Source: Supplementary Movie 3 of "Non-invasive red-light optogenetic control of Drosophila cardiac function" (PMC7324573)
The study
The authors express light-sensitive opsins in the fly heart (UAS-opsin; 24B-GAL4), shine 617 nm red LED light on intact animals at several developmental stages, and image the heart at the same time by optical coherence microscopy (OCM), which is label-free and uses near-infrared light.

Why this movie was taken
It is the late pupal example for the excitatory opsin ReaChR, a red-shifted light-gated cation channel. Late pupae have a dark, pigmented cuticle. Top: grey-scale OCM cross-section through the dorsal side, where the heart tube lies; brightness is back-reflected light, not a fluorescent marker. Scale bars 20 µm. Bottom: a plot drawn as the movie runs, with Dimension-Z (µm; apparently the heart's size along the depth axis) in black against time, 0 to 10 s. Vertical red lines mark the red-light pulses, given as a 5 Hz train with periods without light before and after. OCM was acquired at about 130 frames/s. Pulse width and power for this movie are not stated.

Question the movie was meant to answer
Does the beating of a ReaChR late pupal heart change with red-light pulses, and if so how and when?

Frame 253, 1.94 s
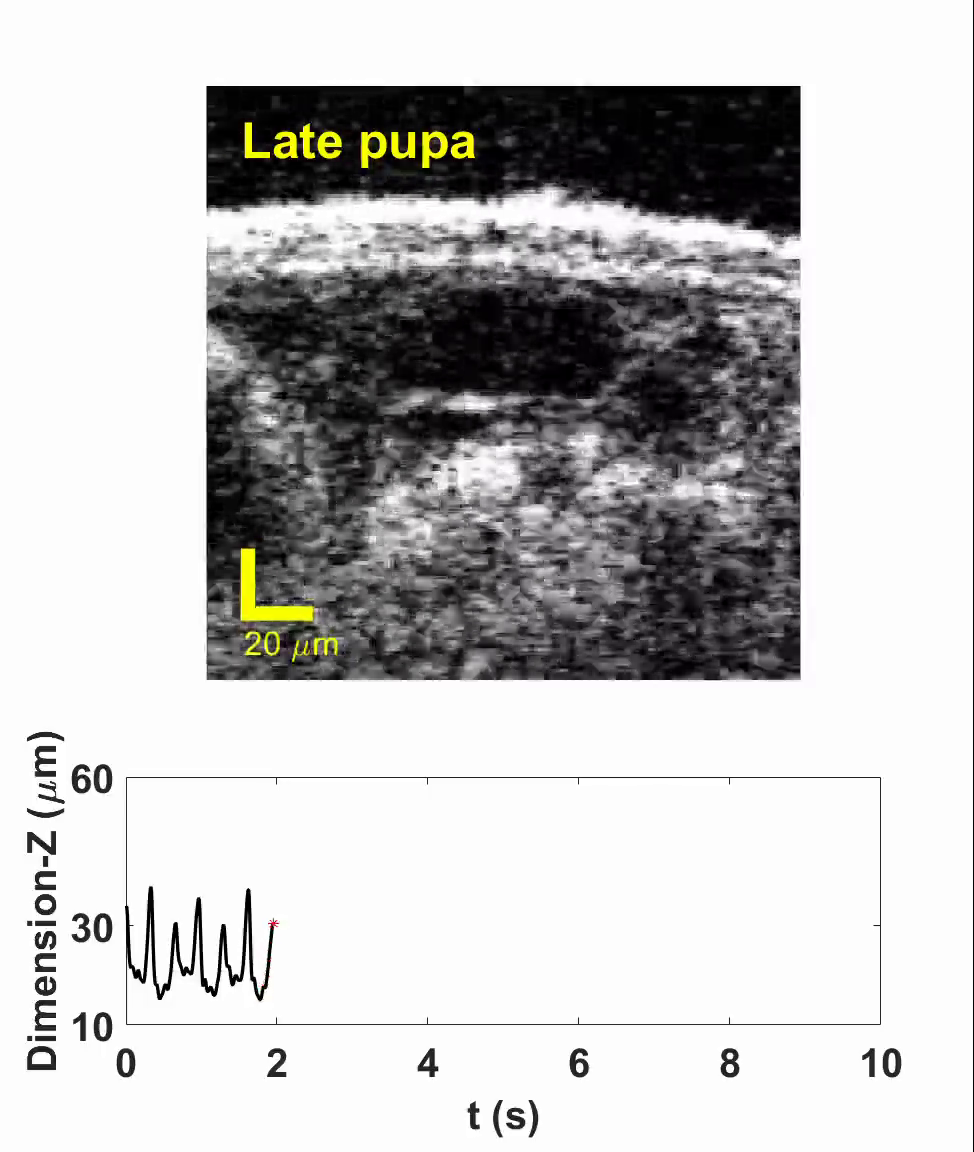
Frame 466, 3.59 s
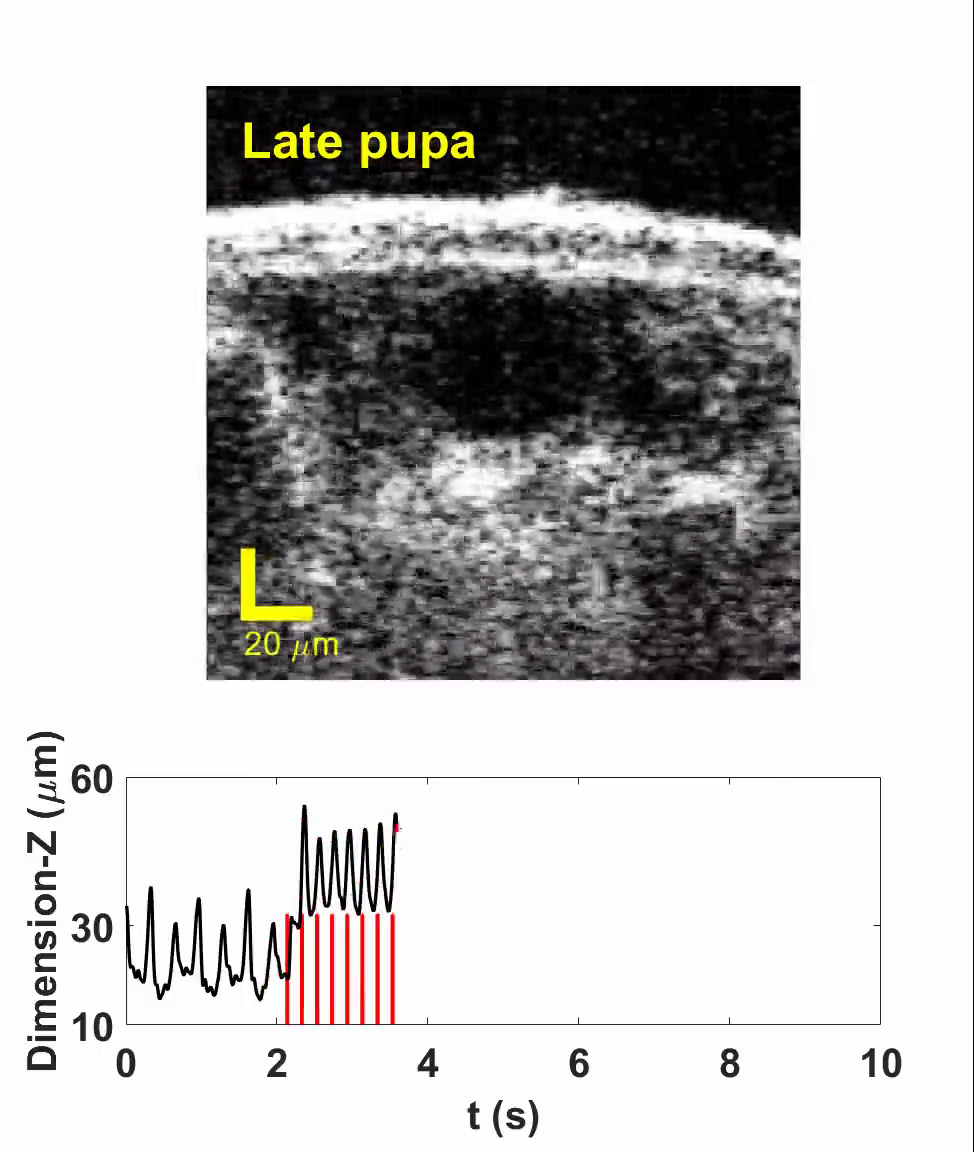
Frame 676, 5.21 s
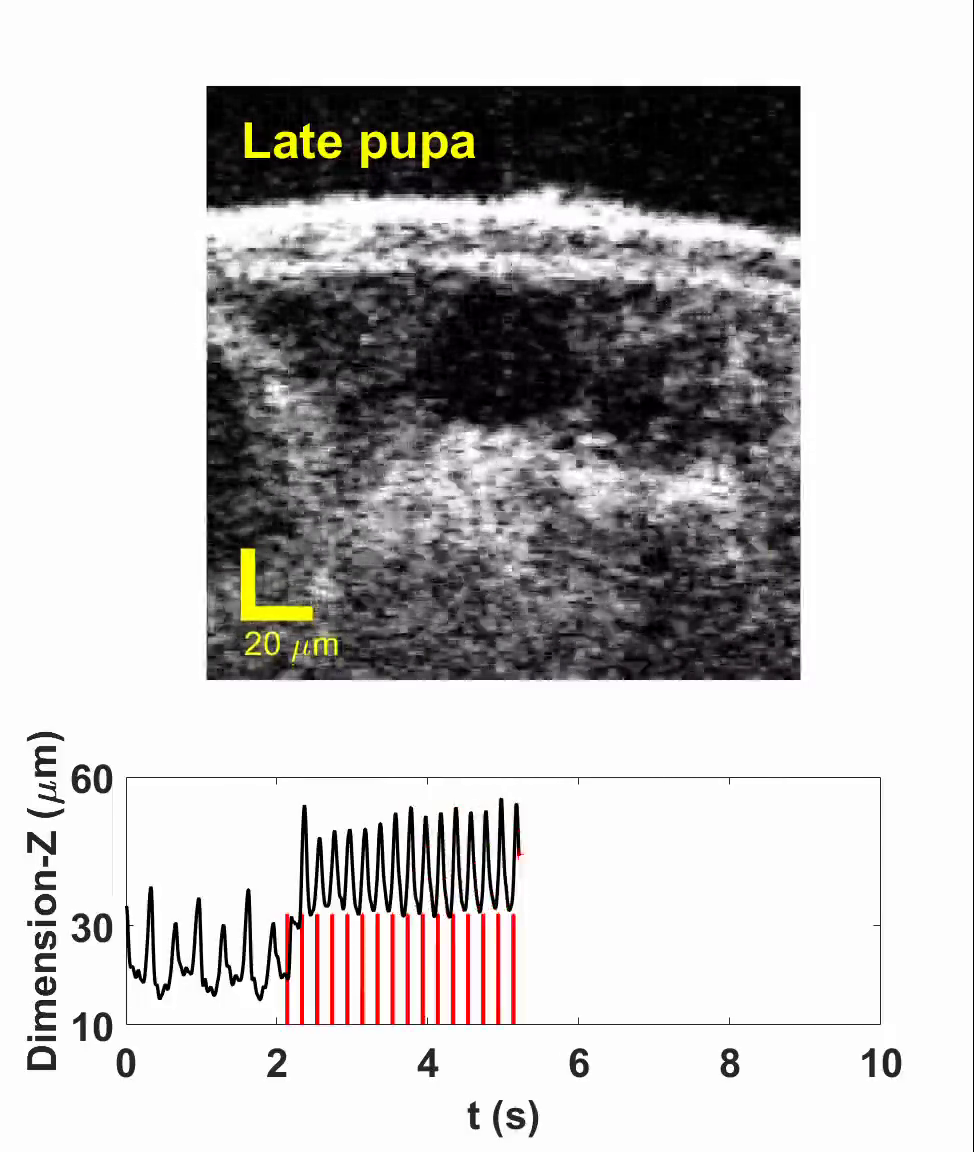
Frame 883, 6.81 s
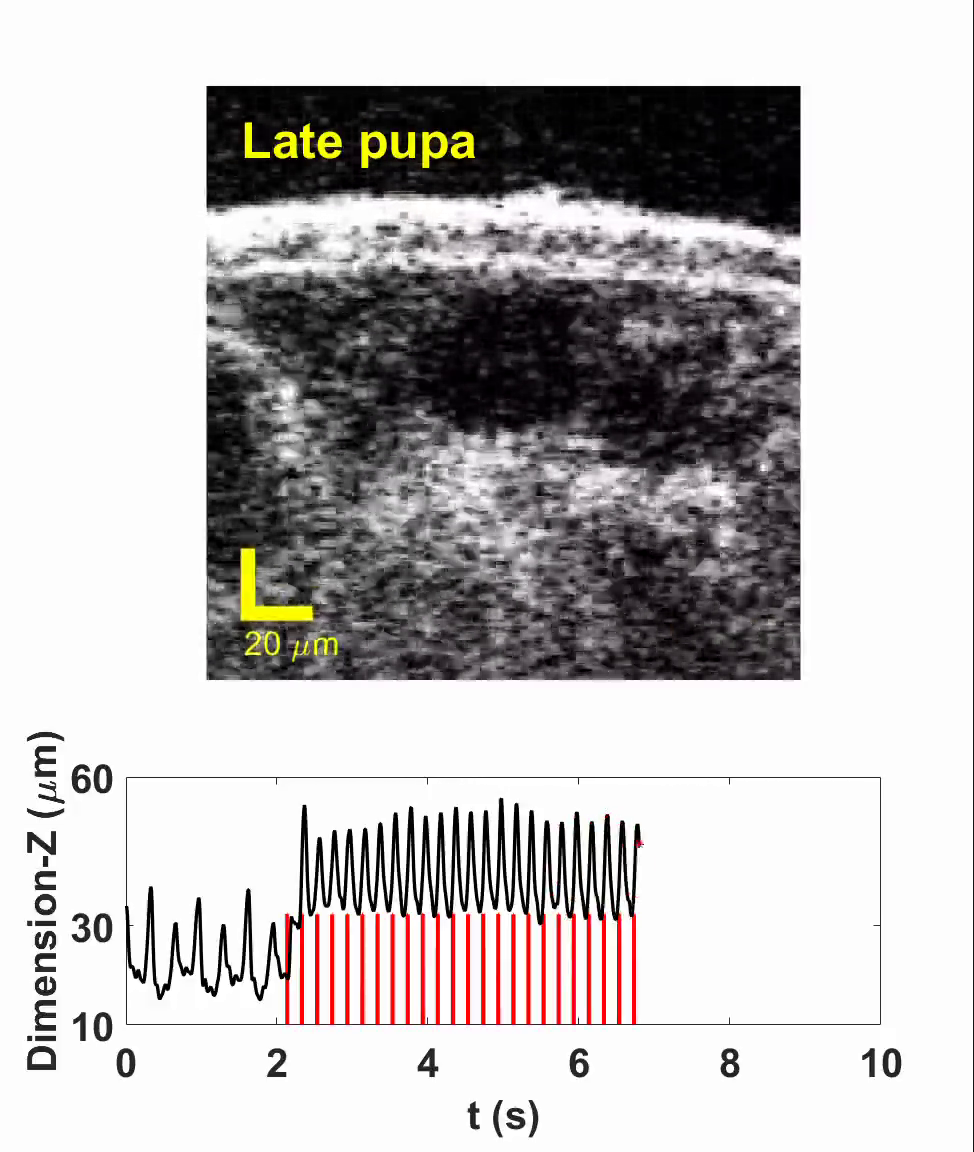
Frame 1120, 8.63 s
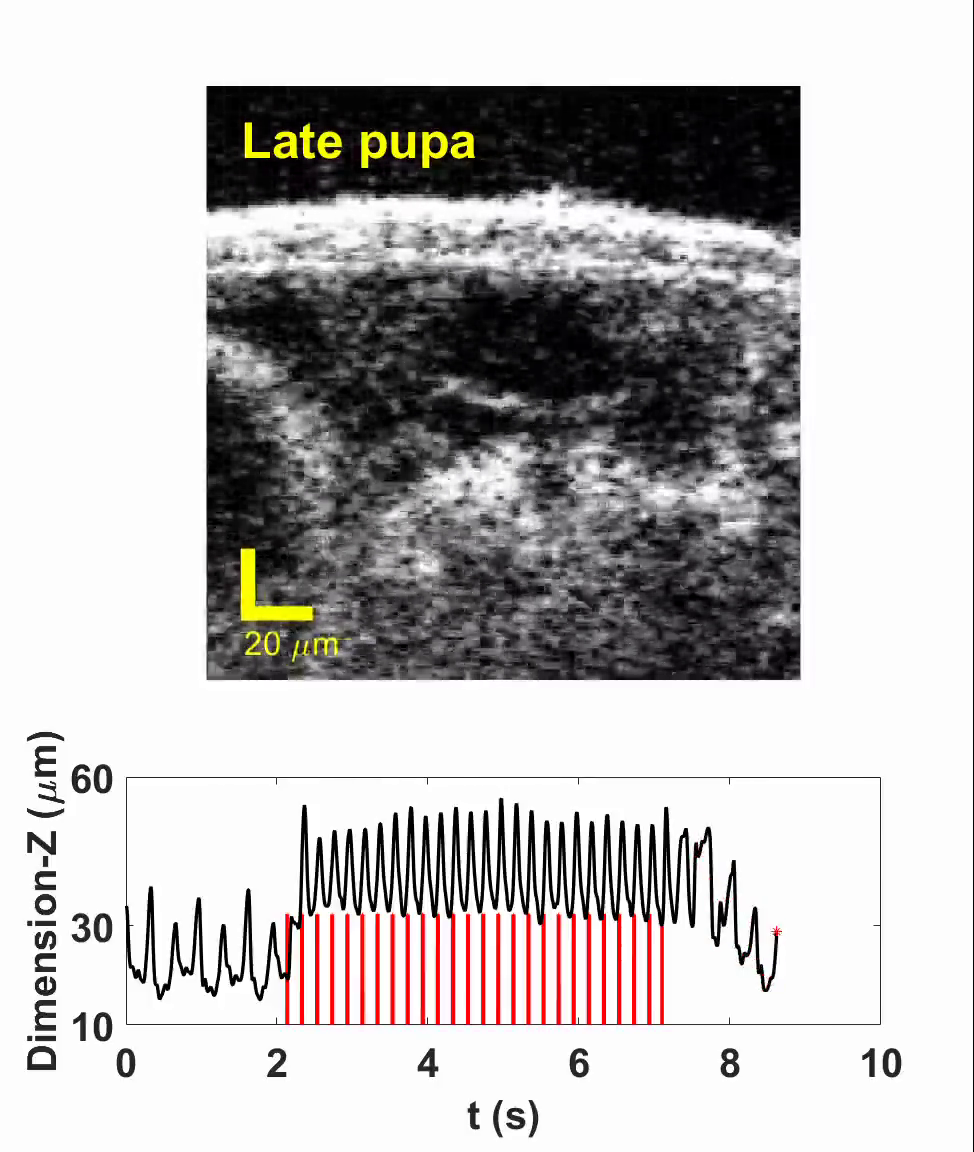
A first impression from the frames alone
The heart stays deeper throughout the red-light train and for about 0.6 s afterwards. Seen: depth swings between about 31-34 and 48-55 µm during the train, against about 15-20 and 30-38 µm before it. The separate ventral wall descends onto the granular tissue, the dark gap closes, and the lumen becomes rounder and deeper. The kymograph shows an abrupt change near 2.1-2.3 s and a reversal near 7.7-8.5 s. Established: stronger depolarization of cardiac muscle would be expected to narrow the tube, and end-systole here is shallower in contraction, not deeper. Inference: ReaChR in 24B-driven muscle under or beside the heart (ventral longitudinal layer, alary muscles) may pull the floor down tonically, while the heart itself beats with each pulse. Light-induced sliding through the imaging plane is the main alternative.

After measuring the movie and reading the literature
Light-paced pupal fly heart stays swollen between beats
In one late pupal fly, while red light drove each heartbeat, the heart tube filled more and kept about twice as much cross-section at the end of each squeeze as in its own beats, and this reversed within about a second and a half after the light stopped; the cause is untested.

What is untested comes first: this is one animal, one train and one imaging plane. No flow, wave, adjacent plane or heart-only driver was available, so cause is inferred.

What is seen is clear. A resting late pupal heart squeezes down to 514±228 µm² of lumen (n=6). When red light takes over the rhythm it stops at 1075±49 µm² (n=24), and its filled area rises from 1845±239 to 2689±125 µm². The authors' plotted depth agrees with my segmentation (r = 0.90). After the last pulse at 7.10 s, diastole stays large until about 7.7 s and depth returns by about 8.8 s. The heart does not move less blood area per beat; it moves slightly more, but a smaller fraction of what it holds.

The proposed tonic downward pull on the floor does not fit: median floor depth is 91 µm before and 90 during, deeper only in diastole, although wall and floor touch during the train. The first pulse, a single event, narrows the flat tube from 56-60 to 35-41 µm and deepens it at similar area, as a circumferential squeeze with trapped contents would. Later paced beats stop emptying by about 100 ms.

Two clear unpaced contractions after the train, from similar filling, reach 825 and 625 µm², below every paced beat. Against this, their depth is not clearly lower, they follow a longer pause, and the mean of all five post-train intervals is no different from paced. Since the spot covers the whole tube, near-simultaneous contraction replacing a travelling wave is my preferred cause, at 0.4. A suspensory muscle holding the tube open stays possible, at 0.25, because depth recovers slowly.

Plane slide is unlikely, not excluded: the cuticle is still in depth and landmarks persist, but two matches lie near the search limit. The effect recurs in 2 of 3 other ReaChR movies, early pupa and a moving larva, not adult, and in 0 of 2 NpHR late pupae.

The source paper plots it without comment in what I read. By eye, its late pupal M-modes show an unclosed lumen in 3 of 3 trains versus 0 of 3 in wild type, at 3 of 3 capturing powers and 4 of 4 capturing widths, less clearly at 40 ms. Its text concerns rate. Seven searches found no report of it; the group's 2015 paper was not available. Deciding test: a longitudinal section or two planes under whole-tube versus focal light, with a heart-only driver.

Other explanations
1. Alary, ventral longitudinal or other suspensory muscle holds the tube open (first reader), 0.25. For: 24B drives opsin widely in muscle (established knowledge); minimum width larger in the train (45 vs 32 µm); slow recovery of depth; adjacent tissue shifts by up to about 3 µm. Against: floor not tonically lowered (with the limit above); first pulse narrows the tube; early pupal swelling gradual. Only the downward-pull version is counted against; a lateral pull is open. PMC10822924 leaves active or passive alary function unsettled.
2. Sustained depolarisation or slow opsin closure weakening the beat, 0.15. For: larger residual area. Against: larger diastole and fast refilling after 150 ms.
3. Sliding through the imaging plane, 0.1. For: larval neighbours move with light; two landmark matches sit near the search limit. Against: landmarks recognisable, change beat-locked and reversible. The deciding test, an adjacent plane, cannot be run.
4. Rate alone or changed beat direction, 0.1. Against rate: filling rises though time is shorter. A changed wave origin cannot be excluded.
5. Light or heat without opsin: wild type does not show it in the late pupal M-mode, 0 of 3 trains in one animal (Fig. 2c); NpHR late pupae stay in their resting range, 0 of 2. Under 0.02.

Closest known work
Nearest: PMC7324573 (opened), the source; it plots the swelling and discusses only rate. Left as new: the lumen measurements, the first-pulse narrowing, the floor test and the comparison with unpaced beats.
PMC4758921 (opened by keyword): ChR2.XXL under 24B-GAL4 in dissected larval hearts, continuous blue light, rate counted; no lumen size in the passages read.
PMC10822924 (opened by keyword): alary muscle review; function unsettled; no such light test in the passages read.
PMC13232562 and PMC2740824 (abstract openings only): mouse optogenetic tachypacing haemodynamics; transgene-induced dilated cardiomyopathy in adult flies.
The group's 2015 ChR2 fly pacing paper did not come up and was not read.

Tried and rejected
- First digitisation caught the axis; redone, where some false peaks and troughs remain, so its means were not used. Larval trough values in a check have the same fault (SD 17-20) and are not used.
- 'Only a change of shape': fits the first pulse, rejected for the train because area rises.
- 'Floor pulled down tonically': not supported.
- 'Paced beats remove less area': rejected, they remove more; only the fraction falls.
- Adult as a repeat: rejected, size falls and the image shifts.
- Literature on synchronous versus peristaltic fly heart contraction: two of seven searches aimed at it found nothing relevant.

